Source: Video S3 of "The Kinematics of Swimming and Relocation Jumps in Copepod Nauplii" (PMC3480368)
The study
The authors use high-speed video to describe how the larvae (nauplii) of three planktonic marine copepod species move, tracking the body and the tips of the appendages. Nauplii have three functional pairs of appendages: antennules, antennae and mandibles. These are not labelled in the frames.

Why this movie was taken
It gives example spontaneous relocation jumps of one species, Acartia tonsa. The animals are untreated, from culture, in seawater at 16°C with the small alga Rhodomonas salina (about 7.6 µm) as food. Grey-scale transmitted halogen light; no stain or fluorescent marker. The caption lists four examples, body lengths 0.303, 0.280, 0.318 and 0.138 mm, apparently shown one after another in a single panel; magnification may differ between clips. Filmed at 2000 or 2200 frames per second (about 0.5 ms per original frame) and played 250 times slowed; many file frames are repeats. No clock or scale bar is visible in the first and last frames; body length can serve as scale.

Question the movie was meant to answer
How do the appendages and the body move during a jump, and how does body position change over time?

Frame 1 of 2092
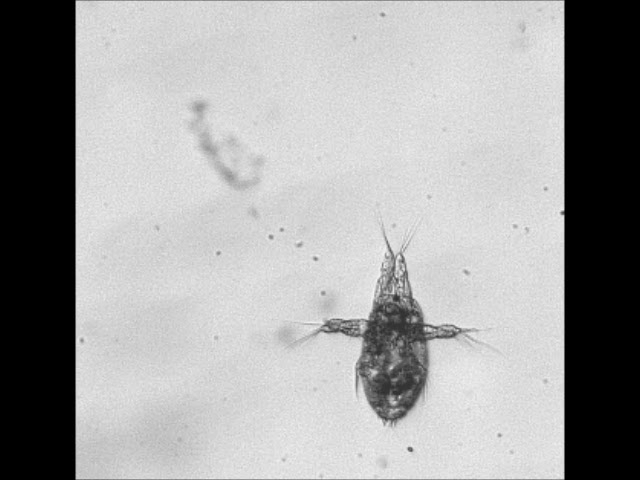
This Acartia tonsa nauplius is a larva about 0.3 mm long, if this is the first listed example, and it swims with three pairs of muscle-driven limbs on a compact, unsegmented-looking body. The antennules project forward side by side, the antennae reach out almost perpendicular to the trunk, and the fine bristles along the rear flanks probably belong to mandibles lying close to the body. A dark spot between the antennule bases is probably the naupliar eye, and the dense trunk holds gut and other tissue that cannot be separated here.

Acartia nauplii are known to spend most of their time passive, broken by brief jumps. At this size viscosity strongly damps coasting, so a limb must produce more force sweeping backward than returning. In copepod nauplii generally, the limbs beat backward in sequence and recover more nearly together, with setae spread on the power stroke and folded on the return. The movie tests how that cycle turns into forward, and possibly backward, body displacement.

The animal appears poised before a jump: limbs are extended symmetrically, and their setae are sharp even at the tips, consistent with little movement, though one frame cannot prove rest. Small particles around it, some probably Rhodomonas cells, may reveal displacement and flow.

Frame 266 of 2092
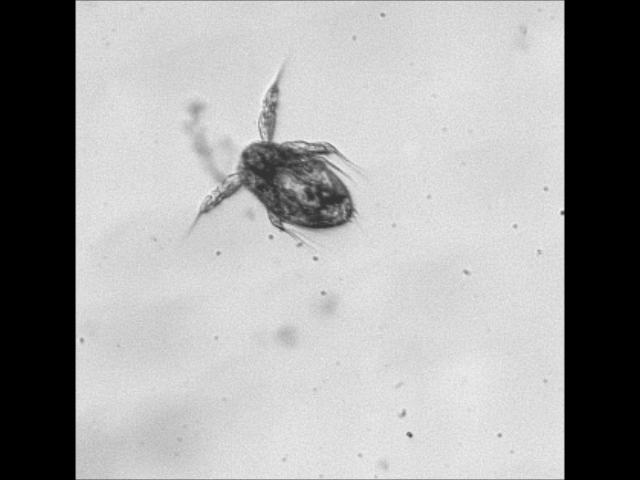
The nauplius is now mid-jump, driving itself forward with repeated beats of its antennules and antennae, and it has moved about 1.6 body lengths along its path (near 0.5 mm if this is the first example). Three backward strokes are visible. In each the antennae lead and already lie against the trunk while the antennules are only partway back, so the stroke passes from rear limbs to front, as reported for attack jumps of this species (PMC3483301). This may keep neighbouring limbs from colliding and spread thrust over the beat.

In both recoveries the antennules swing forward and the body slips back, by about a fifth of its length after the first stroke and a sixth after the second. This is expected where viscosity dominates: the returning limbs push the animal backward, but less than the power stroke pushed it forward.

The body also turns about 60° to one side, roughly 40° of it in the first beat. There the antennule on the inside of the turn starts first, by about 50°, and also returns first; its outer partner follows later and ends farther back. The lead is small in the next two, straighter strokes, so left-right timing as well as sweep size probably steers it.

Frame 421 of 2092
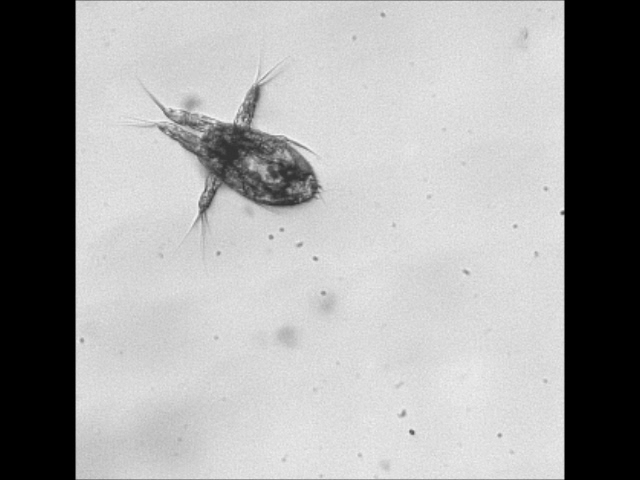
The nauplius finishes the beat, resets its limbs and settles into a posture much like the one before the jump, so this bout has probably ended. The last part of the power stroke carries it forward about a fifth of a body length. The antennules and antennae then swing forward as overlapping pairs, supporting the expected near-simultaneous recovery. Their setae first trail backward in narrow bundles, probably lowering drag, yet the body still slips back about a sixth of its length.

The animal then creeps forward about a quarter of a body length, gradually slowing, while nearby particles stay put, so bulk flow is not carrying it. Because it had just moved backward, this is not simple coasting. Recovery leaves the antennae pointing obliquely forward, and during the creep they swing back some 45° to stand perpendicular to the trunk with setae fanning out, which probably gives weak thrust; fluid set moving by earlier strokes may also push it. The net gain is about a third of a body length.

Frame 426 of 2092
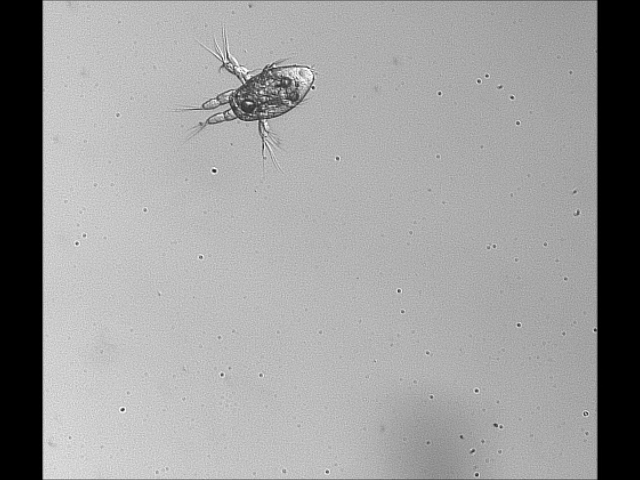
A different nauplius now appears, so its place and heading say nothing about the first animal's jump. It is probably the second listed example, about 0.28 mm long. It holds nearly the same posture as the first animal before and after jumping: antennules together in front, antennae symmetrically out at about 75° to the trunk. Two animals sharing this pose suggests a standard ready position, with the limbs already forward so that a jump can open directly with a power stroke. It shows no visible movement yet, though these few frames may be repeats.

The antennules show jointed segments ending in long setae, and the antennae end in several splayed setae that could act as a paddle when swept back. Finer setae along the flanks probably belong to the mandibles. The rounded dark body near the antennule bases may be the naupliar eye, while those farther back could be gut contents or lipid.

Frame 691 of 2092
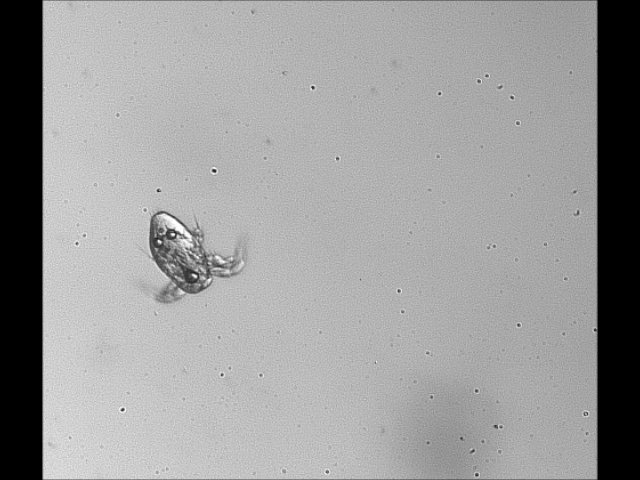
The second nauplius is now deep in a jump that doubles as a sharp turn: it has travelled about two body lengths and swung its heading through nearly 100°, toward one side. Three beats carry it, each surging about 0.7 to 1 body length. In each power stroke the antennae are already swept back with setae fanned while the antennules are partway, which supports the rear-to-front order seen in the first animal. In each recovery, including the present one, antennules and antennae come forward as overlapping pairs with setae trailing toward the tail, probably reducing drag. The returning limbs still push the body back, by about 0.15 and 0.12 of its length in the two completed recoveries.

The turn builds up across the beats. In all three power strokes the antennule on the inside of the turn leads, by roughly 60° in the first beat and somewhat less in the next two, as it did in the first animal's turning stroke. The outer one catches up by the end of the sweep. Steering therefore probably depends on left-right timing: the outer antennule is still pushing after the inner one has done much of its work, though the movie does not show force directly.

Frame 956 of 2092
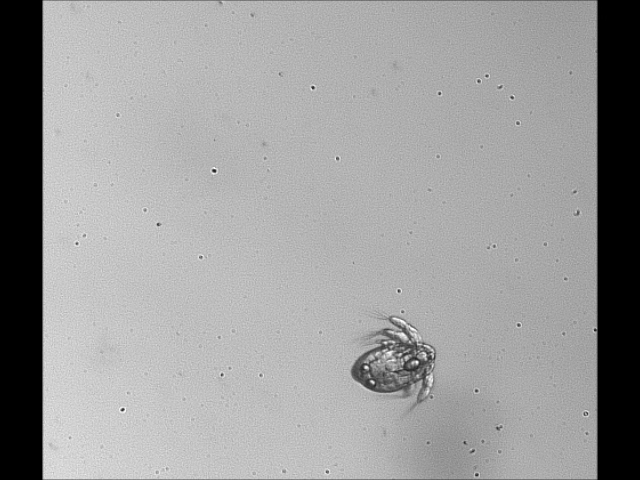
The second nauplius is still jumping, and it tightens its turn while travelling about another 2.7 body lengths, near 0.75 mm. Its heading swings roughly 70° further in the same direction, so the manoeuvre now approaches a U-turn. Three more beats appear, each surging about 1.1 body lengths, rather more than the first beat of this jump. Between surges the limbs return to the ready posture and the body slips back about 0.12 to 0.14 of its length, so recovery cancels around a tenth of each gain. The animal does not pause there, unlike at the first animal's jump end.

Most of the turning accompanies the surges, with the rest in the early recoveries, again linking steering to power strokes. In all three the inner antennule leads by roughly 30–45°. Now, as the stroke ends, the antennules look nearly symmetrical, because the outer one has caught up. Body roll could still exaggerate part of the difference.

A particle near the animal's former position drifts about 0.4 body length and slows, while others stay put. Locally stirred water therefore probably keeps moving briefly, making wake-assisted creep plausible in the first animal.

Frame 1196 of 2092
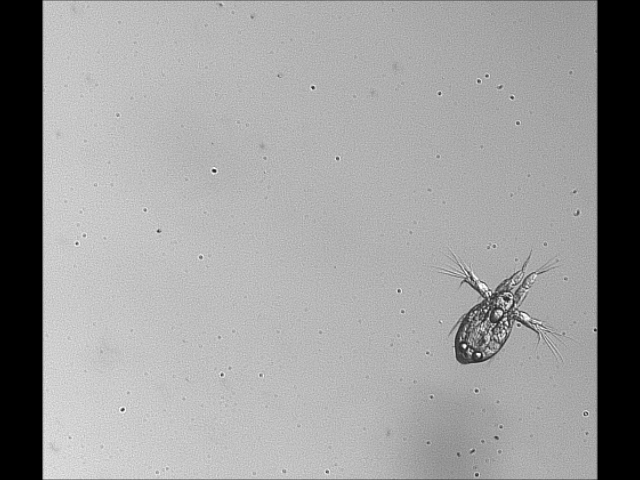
The second nauplius completes its stroke, resets, ends its jump with one more beat, then settles back into the ready posture, which supports this as a usual start and end position. The first recovery brings the limbs forward while the body slips back about 0.12 of its length, and the last does the same by about 0.14. This supports the idea that returning limbs cancel some thrust.

In the last power stroke the antennae again lie back before the antennules have swept far, and the body surges about 1.1 lengths. Its heading swings about 25° during this beat, with the inner antennule again well ahead at first, and turning nearly stops once the limbs reset. From start to finish the animal has turned through a little more than a U-turn.

As in the first animal, a slowing forward creep follows, about a quarter of a body length, while the antennae swing outward and rearward from oblique to perpendicular with setae fanned. A particle beside the trunk moves partly with the animal, so entrained water probably contributes, although weak antennal thrust remains possible.

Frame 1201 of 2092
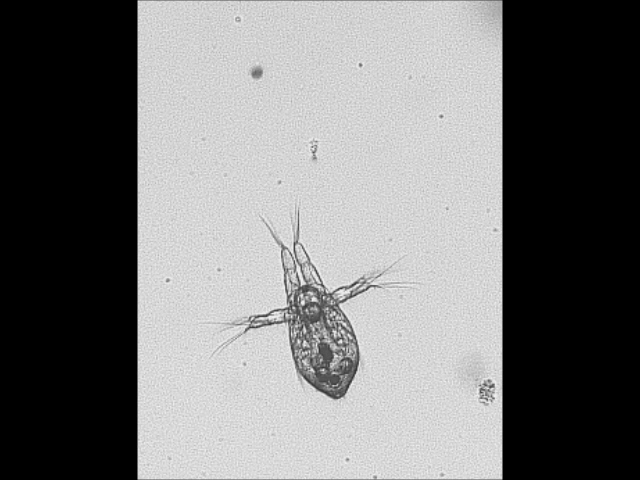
A third nauplius now appears, probably the 0.318 mm example, so its place and heading are not a continuation of the second animal's jump. It already holds the ready posture, with antennules side by side ahead of the head and both antennae about 85–90° from the trunk. Three animals sharing this pose strengthens the idea that limbs are parked forward, leaving the next movement free to be a power stroke. No movement is visible yet, so the animal is probably passive before a jump.

Each antenna seems to split into two branches carrying splayed setae, in line with the two-branched antennae known in copepod nauplii; this would widen the paddle when it sweeps back. The hind trunk tapers to a blunter point than in the second animal, which may reflect stage or viewing angle. The dark mass inside is probably gut contents, and the rounded bodies beside it possibly lipid droplets. Nearby particle clumps can serve as position markers.

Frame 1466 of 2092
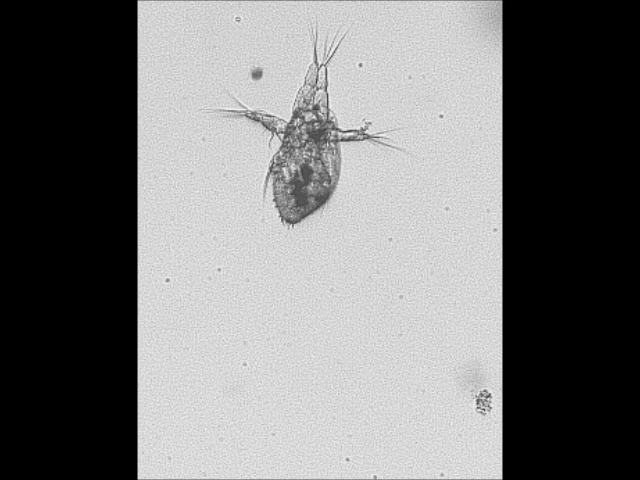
The third nauplius makes a short jump with two beats, travelling about 1.4 body lengths (near 0.45 mm if it is the 0.318 mm example), then settles into the ready posture. Both power strokes again show antennae swept back while the antennules are still opening, with surges of about 0.6 and 0.9 length. The following recoveries bring antennae and antennules forward together, with the antennule tips bent and setae trailing, and the body slips back about 0.15 each time. A mandible swings out modestly from the flank as each recovery begins and folds back as the antennae reset. Its part is small but not nil, although mandibles were reported motionless during attack jumps of this species (PMC3483301).

The animal turns about 30°, and the inner antennule leads in both strokes, matching the second animal. Its internal bodies shift and one flank becomes more exposed, so it probably also rolls, which could exaggerate that asymmetry.

After the last recovery it creeps forward about a fifth of a body length as the antennae swing back about 45° to perpendicular. A clump originally ahead moves about half a body length aside and now lies beside an antenna, displaced by limb contact or local flow.

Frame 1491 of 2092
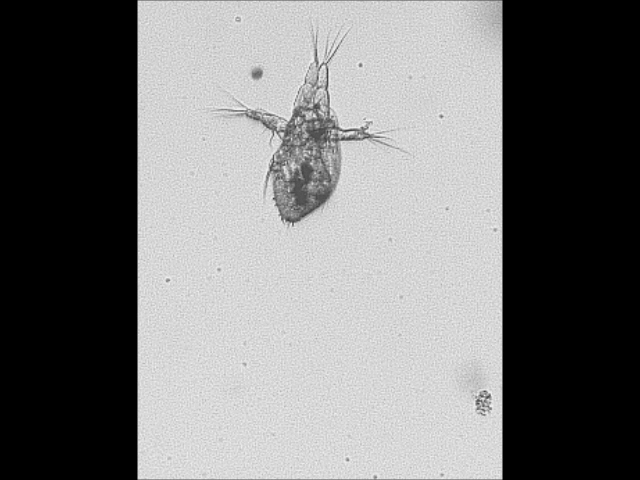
The third nauplius has all but stopped, and its jump is over. The body shifts forward by no more than about 1% of its length, close to the limit of what can be measured, so the slow creep after the last recovery has nearly died out. The antennules stay parked together in front, the antennae hold the same angle with setae spread, and the mandibular setae remain along the flank, so no limb is starting another stroke.

Nearby particles also stay in place, suggesting that the stirred water has largely come to rest too. This fits strong viscous damping, but it does not show whether the earlier creep came from the wake or from weak antennal thrust, since both have now faded. The interval probably spans only a few milliseconds of real time, so it shows the end of this bout, not how long the animal will rest. The clump stays beside the antenna tip, but with both nearly still, attachment cannot be judged.

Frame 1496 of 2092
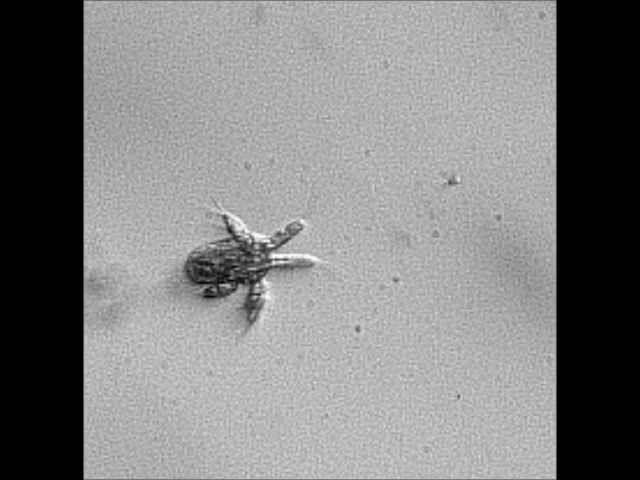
A fourth nauplius now appears, with no link to the third animal's path. It is probably the 0.138 mm example, less than half the length of the others and so likely an earlier stage. Its oval, round-ended trunk fits that, and its antennules look long relative to the trunk. At this size viscosity should dominate even more, so any coasting should die out sooner, a prediction its jump can test.

It has not visibly moved yet, but its pose differs from the shared ready position. One antennule points ahead while its partner splays about 35–40° to the side; one antenna slants rearward while the other stands nearly perpendicular, and a mandible lies along one flank. The "standard" pose may therefore vary with stage, although body roll, an oblique view or a clip starting mid-movement could also explain this. Few setae are visible, perhaps because young stages carry fewer, or because coarser image detail hides them.

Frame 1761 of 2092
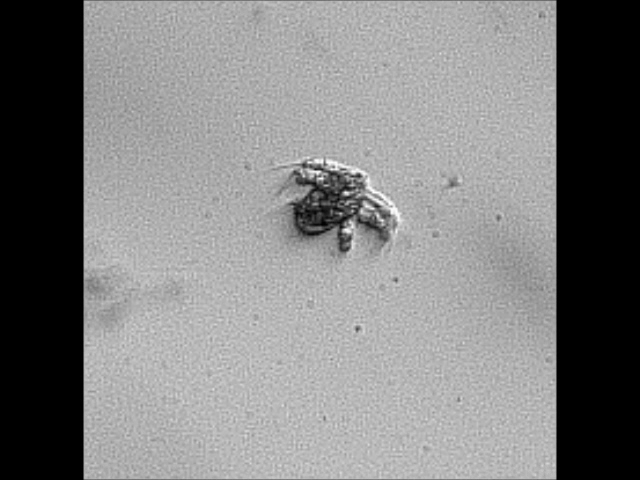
The fourth nauplius stays still in its opening pose for roughly 2 ms, makes two power strokes and is now drawing its limbs forward again, about 1.4 body lengths (roughly 0.2 mm if it is the 0.138 mm example) from where it started. Because the limbs begin from stillness, the splayed antennules look like this animal's resting stance, whether from stage, roll or viewing angle, and not a stroke caught midway. The antennae then sweep back and the antennules open after them. After recovery its antennules lie nearly parallel in front, and the second stroke follows without a pause.

The first stroke carries it forward about 0.7 body length, then the recovery drags it back about 0.4; the second gains about 1.2. That relative slip is more than twice those measured in the larger animals, as expected if viscosity lets the body follow limb forces almost without coasting. Smaller setae that contrast less between strokes could also contribute. Slip in the second recovery has only begun.

A visible mandible swings out from the flank as recovery starts and is back against it before the next antennule sweep. The heading turns about 40°, all of it before that second sweep. The antennule on the same side leads by about 70° in the second stroke too, without further turning, so a timing lead alone does not set the turn.

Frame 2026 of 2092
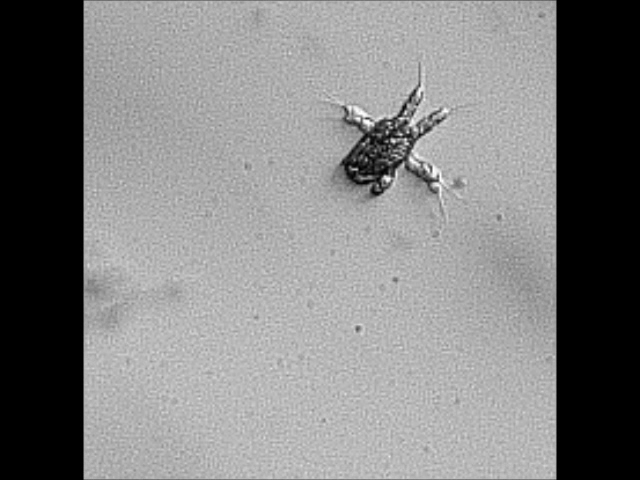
The fourth nauplius finishes its second recovery, makes one more beat and then slows with limbs reset, nearly 0.9 body length (roughly 0.12 mm) farther on. The antennae again sweep back before the antennules, and the whole power stroke carries the body about 1.2 lengths. The same antennule leads again, by roughly 100° to its partner's spread position at mid-sweep being uneven, yet the heading changes little, so such a lead does not by itself turn the animal.

The body slips back about 0.36 of its length in each of these recoveries, while limbs return as overlapping pairs. With the 0.4 seen after the first stroke, all three slips are well above the 0.12–0.2 of the larger animals, which strengthens the case that the smallest animal loses more ground. The mandible again swings out at the start of recovery, while the antennules are still back, and returns to the flank as the antennae reset, ahead of the next stroke.

The nauplius then creeps forward about a quarter of its length as its antennae swing back to perpendicular, setae fanned, and its antennules part again. At the previous tempo the antennae would already be fully back, so the bout is probably ending, though a slow new stroke remains possible. A particle beside one antenna stays put, favouring weak antennal thrust over broad wake flow.

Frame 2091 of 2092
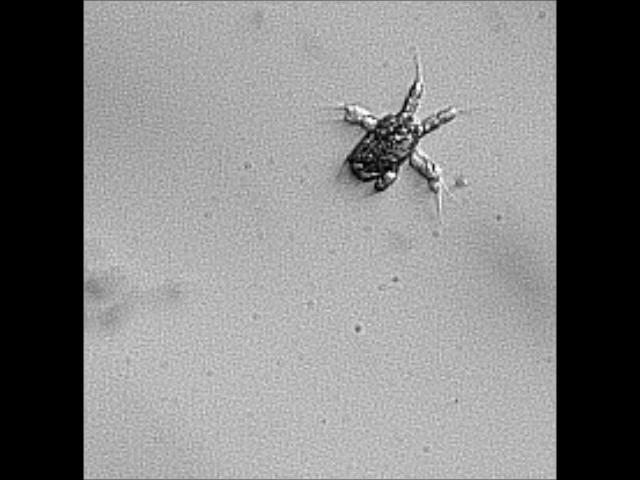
The fourth nauplius has very probably ended its bout: for about two-fifths of an earlier beat, no limb launches a fast stroke, so the slow new stroke I left open looks unlikely. It still creeps forward about 7% of its length, slowing to about half its early pace. Inertia cannot easily explain this, because viscosity should stop a body this small within roughly a millisecond, whereas this interval probably spans nearly ten.

The antenna tips stay almost fixed in the water while the trunk advances between them, so the antennae pivot slightly rearward relative to the body. The antennules part further, to about 40°, close to the splay it held before jumping, so the animal returns to its own starting stance. The mandible in view remains along the flank. With nearby particles almost still, slow limb drift giving weak thrust explains the creep better than broad wake flow. Whether muscles actively pull or the limbs relax to a resting angle is unclear. Across all four animals, displacement comes mainly from power strokes, and every recovery cost ground.

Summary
Acartia tonsa nauplii advance by rowing through water so viscous at their scale that the body follows limb forces with little coasting. Antennae sweep back before antennules, driving the body forward. Both pairs then return together with setae trailing, and every recovery costs some ground. Assuming 25–30 file frames per second, each file frame is about 0.13–0.16 ms and all four clips span about 0.3 s.

Animal 1 (frames 1–421, roughly 60 ms) made three beats, turned about 65° and slipped back a sixth to a fifth of its length in each recovery. Animal 2 (426–1196, about 100–125 ms) made seven beats and turned slightly more than a full reversal. Animal 3 (1201–1491, about 40–45 ms) used two beats to travel 1.4 lengths. Animal 4 (1496–2091, about 80–95 ms), less than half as long, made three strokes, starting from rest. Its beats lasted about 20–25 ms, against 12–18 ms in the larger animals. Each bout ended with the limbs reset and a forward creep.

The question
The movie answers this clearly for antennule and antenna sequence and stepwise body motion, and only partly for mandibles and three-dimensional steering. Power strokes give surges of about 0.5–1.2 body lengths, smallest in each jump's first beat. Recoveries push the body back by about 0.12–0.2 length in the three larger animals and 0.36–0.44 in the smallest. Position therefore advances in steps with partial reversal. The best evidence is frames 1–421 for stroke, recovery and slip, 426–1196 for repeated beats and turning, and 1496–2026 for slip in a small animal. Where visible, mandibles swing out as recovery begins and fold back before the next antennule sweep, most clearly in animal 4; how much thrust they add is unknown. A single view cannot separate roll from asymmetric strokes, and four animals cannot establish size trends.

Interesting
1. All four nauplii creep forward about 0.2–0.3 length after their last recovery, while the antennae swing back from oblique to nearly perpendicular. Late in animal 4's creep the antenna tips stay nearly fixed while the trunk advances, suggesting weak thrust from slowly relaxing or actively pulled antennae. In animal 2, moving particles suggest wake help. Confidence is moderate; particle velocimetry alongside limb tracking would separate these.

2. The inner antennule led the turning strokes of all four animals, and in animal 1 the lead was largest in the beat that turned most. Yet animal 4's last two strokes had a clear lead with almost no net turn. Timing probably contributes to steering without being sufficient. Confidence is low to moderate, because roll can mimic asymmetry. Two synchronized orthogonal cameras could test this.

3. Larger animals park antennules nearly parallel, but animal 4 begins and ends its bout with them splayed by about 40°, and at the start that pose is motionless. This points to a different resting posture in this animal, perhaps linked to stage, though a rolled or oblique view is possible. Confidence is low; longer resting recordings of identified stages would tell.

